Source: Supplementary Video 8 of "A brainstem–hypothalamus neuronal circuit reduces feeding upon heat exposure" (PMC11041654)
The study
The authors ask whether tanycytes, cells lining the wall of the third ventricle with a single basal process reaching into the hypothalamus, receive and respond to neuronal input, and whether they take part in feeding control after brief heat exposure.

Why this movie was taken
It is the picrotoxin condition of a set of three (baseline, picrotoxin, picrotoxin plus tetrodotoxin). An acute coronal hypothalamic slice (250–300 µm) from an adult Rax-CreERT2::PC-G5-tdTomato mouse expresses the calcium sensor GCaMP5g in tanycytes after tamoxifen. The slice is superfused with 100 µM picrotoxin, which blocks GABA-A receptors. Single-plane confocal imaging, 20× objective, 488 nm excitation; one panel, 512 × 512 pixels. False colour shows GCaMP5g intensity, from dark blue (low) to orange-yellow (high); brighter means more calcium. Frames are stated to be 600 ms apart; playback is 50 fps. No clock or scale bar is printed. Whether the drug arrives during the clip or is already present is not stated.

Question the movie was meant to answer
What does calcium in tanycytes do, where and when, while GABA-A receptors are blocked?

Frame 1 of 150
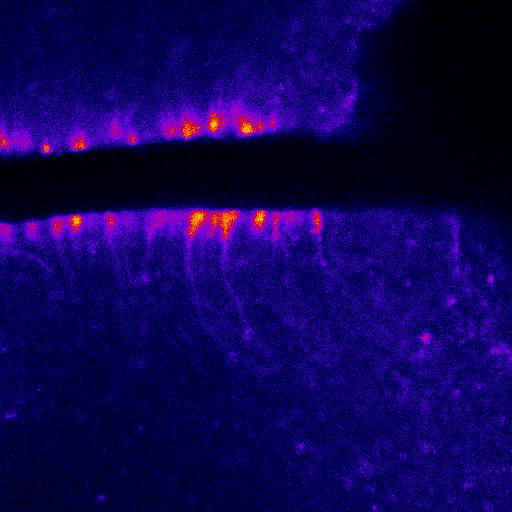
Tanycytes line both walls of the third ventricle here, the unlabelled channel between two rows of GCaMP5g-bright cell bodies. Each cell meets the cerebrospinal fluid at its apical end and sends one basal process into the hypothalamus. Several processes can be followed from the lower wall as thin, curving fibres, so a single cell can be sampled both at the ventricle and deep among neurons. Small bright points in the parenchyma may be pieces of process crossing the focal plane, or other labelled cells.

In other work, tanycytes raise calcium in response to ATP and other transmitters, often through release from internal stores, and gap junctions couple neighbours. Picrotoxin should free local neurons from GABA-A inhibition, so the test is whether their extra firing reaches tanycytes. The drug could also act on GABA-A receptors on tanycytes themselves; the tetrodotoxin condition helps separate these routes.

At this moment the signal is uneven: some somata are bright beside dim neighbours, and processes are much fainter than their cell bodies. One frame cannot tell high calcium from more sensor or simply more cytoplasm in a thick soma, so this is a starting reference, not yet evidence of activity. It may not be a drug-free baseline.

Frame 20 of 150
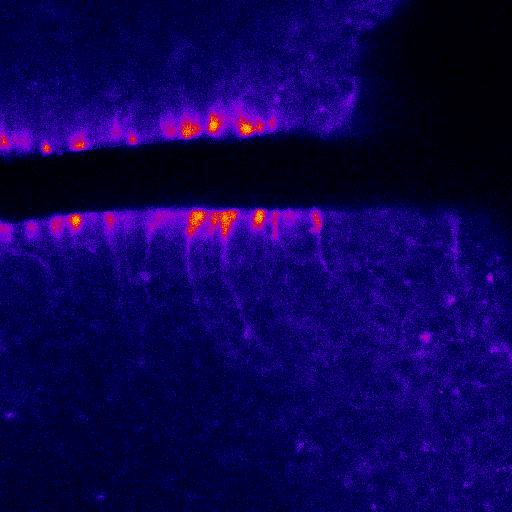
The tanycytes are nearly quiet over these 11 seconds. The one somatic candidate is a small upper-wall soma beside one of the brightest cells: it rises by about a quarter near 5 seconds and again near 11, each time for about a second or less, while its bright neighbour holds its level. A rise confined to one cell and falling back at once fits a brief calcium entry or a very local store release, though it is faint. The lower-wall somata and the long basal processes show no such event, and nothing passes from cell to cell. Their stable unevenness therefore more likely reflects sensor content, soma thickness or resting calcium than cells caught in mid-transient. The slow dimming of the whole tissue is probably bleaching.

If picrotoxin is already acting, disinhibited neurons are not driving most tanycytes; any input may come in bursts or need to build up. If the drug is still washing in, this is simply rest. Sparse activity in one cell is compatible with either.

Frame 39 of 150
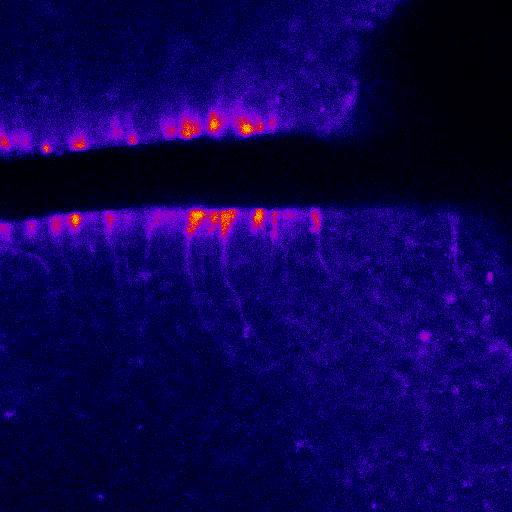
The first strong calcium event of the recording now appears in the parenchyma rather than at the ventricle. Near 14 seconds a small labelled point beyond the far end of the lower wall roughly doubles in brightness for about a second, then returns to its resting level, while the labelled points and the long process beside it stay constant. That isolation argues for calcium rather than a focus shift. The point may be a tanycyte process crossing the plane or part of another labelled cell, so it cannot be assigned. A small upper-wall soma also rises by about a fifth near 19 seconds, as does its counterpart a few cells along the wall.

The other somata stay quiet through about 23 seconds. The long basal process that can be followed to a small swelling among the neurons shows no rise in shaft or swelling, so no signal is seen climbing from its deep end. If picrotoxin is acting, its effect so far reaches only a few scattered compartments; neuronal firing itself is not reported here.

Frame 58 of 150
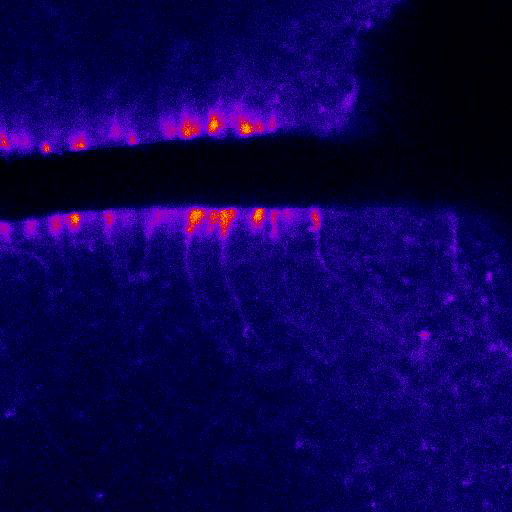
Calcium activity becomes more frequent and reaches a ventricular cell body. Near 32 seconds one of the brightest upper-wall tanycytes rises by about 30% in a compact spot at its ventricular end and is back at rest within about a second. A smaller soma further along the same wall rises in the same image. Shared input could do this, but one coincidence may be chance.

Just before, near 29 seconds, a fibre segment deep to the lower wall and a segment of the basal process below a soma near the opposite end of the row light up together, and both are gone within about a second. The bright point beyond the far end of the wall is also raised between about 28 and 30 seconds. Surrounding fibres and somata keep their level, so local calcium rises are likelier than a focus shift bringing fibres into the plane. A burst of transmitter from disinhibited neurons could raise calcium at several such sites at once, but neuronal firing is not measured. The brightest lower-wall somata and the long process with its deep swelling remain quiet.

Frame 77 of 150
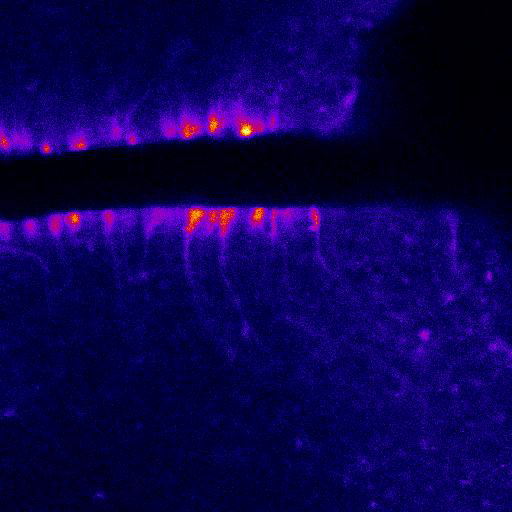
Single tanycytes on both walls now raise calcium briefly and separately. The small upper-wall soma fires near 36 and 40 seconds, and the brightest lower-wall soma rises near 42 seconds for about a second. Near 46 seconds the bright upper-wall tanycyte repeats its earlier event, up by about 40% in the same compact spot at its ventricular end. Recurrence at one spot while adjacent somata hold steady makes a real apical calcium rise likelier than movement, and gives no sign of simultaneous sharing through gap junctions.

The basal processes join in. The one below a soma near the opposite end of the lower row repeats near 41 seconds at the segment that lit up before, without its soma. Between about 43 and 45 seconds short lengths of the brightest lower-wall cell's process also brighten, after its soma had already returned to rest. Process and soma of one cell can therefore act apart. The point beyond the far end of the wall more than doubles near 40 seconds. Brief, local entry or store release fits these events; input from deep neurons is possible but not shown.

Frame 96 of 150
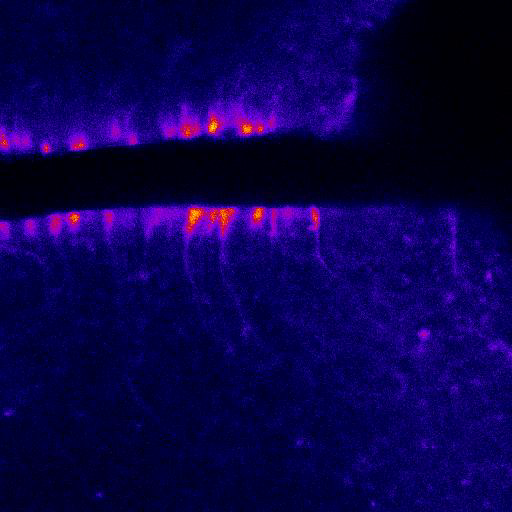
The same few tanycytes keep firing, each at its own times. The bright upper-wall cell's event ends within about a second, and a smaller one follows near 53 seconds. The small soma beside it climbs over about two seconds to a peak roughly 55% above rest near 49 seconds, then drops at once. It peaks about three seconds after its larger neighbour, but it has also fired alone, so an ordered transfer between them is only a possibility.

The brightest lower-wall soma rises at about 46 seconds and more strongly, by nearly 30%, at about 56. A short length of its basal process brightens near 50 seconds without a rise in the soma. The point beyond the far end of the wall reaches its largest rise, about two and a half times rest, near 49 seconds, and a labelled strand at the end of the upper wall brightens near 54.

These short local events recur in individual cells, yet no rise sweeps along a wall or travels the whole way from parenchyma to ventricle. If picrotoxin is acting, disinhibited neurons may be recruiting scattered compartments rather than the tanycyte layer as a unit.

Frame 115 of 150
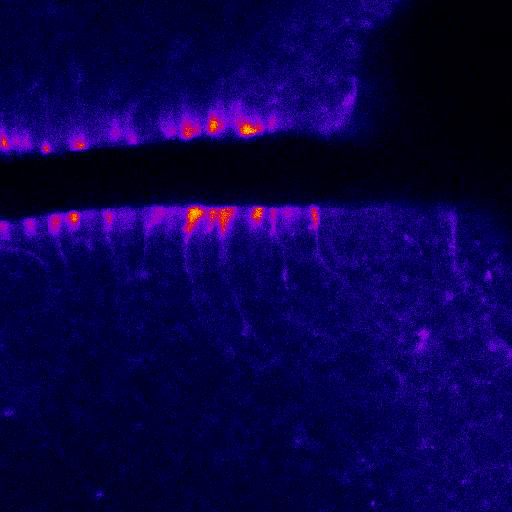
More tanycytes are active now, still without a shared rhythm. The small upper-wall soma fires near 58 and 62 seconds, its larger neighbour near 59 to 60 and both near 68, which is why the pair seems to merge and separate. On the lower wall, a soma near the opposite end of the row gives its first clear event near 65 seconds, up by about 40% in a single image. Its basal process had brightened near 61 seconds.

In the brightest lower-wall cell, the soma rises from about 65 seconds, a length of its process brightens near 66, and the soma peaks near 68. Soma and process are thus active in the same few seconds, but neither consistently leads.

A short swelling on the process below a narrow lower-wall soma lights up near 68 seconds without its soma, and a spot appears beside a deep labelled body that itself keeps its place and shape. With the surroundings steady, these are more likely local calcium rises than a shift of the slice. Other work finds swellings on tanycyte processes in contact with neurons [PMC7818493], so such a site could receive their input, but no firing is reported here.

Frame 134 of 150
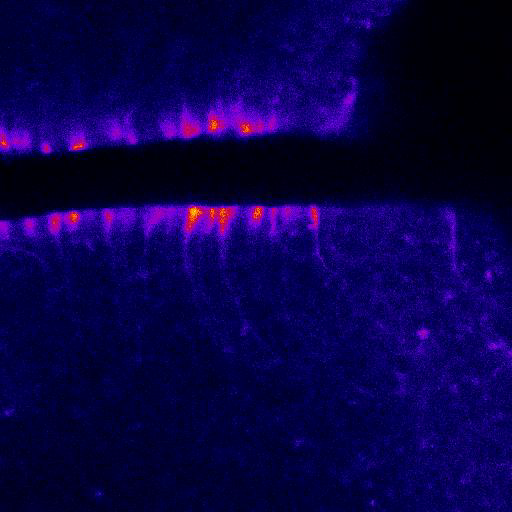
Tanycyte activity is spread over many cells by about 80 seconds, and some rises now last longer. One upper-wall soma climbs from about 75 seconds, peaks about a quarter above rest near 76 and is down by about 78. Another, further along that wall, is modestly raised from about 76 to 80 seconds with a dip between. The brightest lower-wall soma stays raised for about four seconds from 73 seconds. Entry repeated before calcium is cleared, or a slower store release, could prolong a rise in this way. The adjacent upper-wall pair continues with brief events between about 71 and 74 seconds.

The lower-wall tanycyte near the opposite end of the row gives the clearest link between compartments. Its soma fires near 76 seconds, its upper process brightens at the next image, and a deeper length of the same process about a second later. This looks like calcium activity moving outward, away from the ventricle, although one such sequence could be separate local rises. The process swelling seen at 68 seconds had faded within about a second.

Neighbouring tanycytes are still not recruited together, so nothing here shows a wave along the wall.

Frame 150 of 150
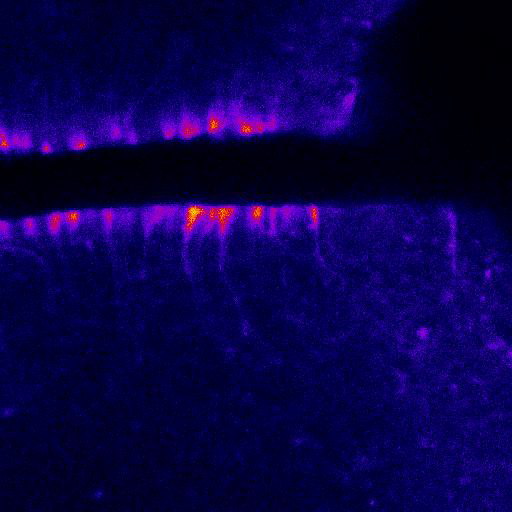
The tanycytes are still firing in isolated places when the recording ends. At about 82 seconds a second curved fibre beside the basal process of the last bright lower-wall tanycyte brightens over two images and fades, while that process and soma stay constant. The swelling below the narrow lower-wall soma lights up again near 83 seconds, at the site it used before, together with a spot deeper in the parenchyma. A repeat at one place favours a local calcium source on the process.

Near the opposite end of the row, calcium rises first in the upper process, at about 85 seconds, and within the next image in the soma; a deeper length of that process follows near 87. The order is the reverse of this cell's event at 76 seconds, so process and soma are linked without a fixed direction. On the upper wall the bright cell and its small neighbour fire near 88 seconds, one image apart.

Such short events could come from calcium entry at contacts with disinhibited neurons, yet none crosses the wall as a wave. Event rates under baseline and tetrodotoxin are needed to say whether picrotoxin or firing drives them.

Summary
Tanycytes line both walls of the third ventricle, each with its apical end at the cerebrospinal fluid and a basal process running among hypothalamic neurons. Over about 89 seconds they show many brief, local calcium rises on a slowly fading background that is probably bleaching. Most last one image, so about a second or less, and stay within one soma or a short length of process. Surroundings hold steady during them, which argues against tissue movement.

The first 20 seconds are nearly quiet. Activity then builds: events of a fixed minimum size number about 13, 37 and 53 in successive 30-second periods. A few sites repeat. The bright upper-wall cell rises by 30 to 40% near 32 and 46 seconds, and its small neighbour by up to about 55%. The brightest lower-wall soma fires near 42, 46, 56 and 68 seconds, a soma near the opposite end of that row near 65, 76 and 86. An unidentified point beyond the far end of the wall more than doubles repeatedly. Basal processes often brighten without their soma. Other lower-wall tanycytes stay quiet, and no wave crosses either wall.

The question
With picrotoxin present in the stated condition, tanycyte calcium consists of short, asynchronous and recurrent transients in a subset of somata and in fine processes, becoming more frequent during the clip. Frames 54 and 77 show the repeated apical event, frame 82 the small neighbour, frame 109 the lower-wall soma, frames 115 and 139 one process swelling firing twice, and frame 138 a curved fibre. A companion clip of what appears to be the same slice is much calmer, about 14 comparable events per minute against 69, with no build-up. However, the available files for the baseline and the picrotoxin plus tetrodotoxin conditions are identical, so which one it shows is uncertain. The rise in rate would fit drug wash-in or accumulating network activity. This movie alone does not show that picrotoxin caused it or that neurons drove it.

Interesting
First, the bright upper-wall cell repeats its rise at the same ventricular spot. It may have an apical calcium domain, perhaps sensing cerebrospinal fluid. I am fairly confident that it is a calcium event, but not of its source. Local application of transmitter at the apical end or along the process, with and without store depletion, would test this.

Second, process and soma of one tanycyte can act apart or in sequence. In the lower-wall cell near the opposite end of the row, the soma preceded its process near 76 seconds and followed it near 85. Processes may host independent calcium sources that only sometimes recruit the soma. In astrocytes, fast events in processes may depend on entry through channels and ionotropic receptors [PMC8533159]. Confidence is moderate for independence, low for direction, since the lag is one image. Imaging at ten or more frames per second during glutamate uncaging on a traced process would test it.

Third, neighbours did not fire as one, although tanycytes are coupled through connexin 43 [PMC6275304] and glucose can evoke a wave carried by released ATP [PMC5363357]. These events may be too small to spread. The small upper-wall soma often peaked about two to four seconds after its larger neighbour, but also fired alone, so a link is only suggestive. Stimulating one cell with gap junctions or P2Y1 receptors blocked would distinguish the routes.

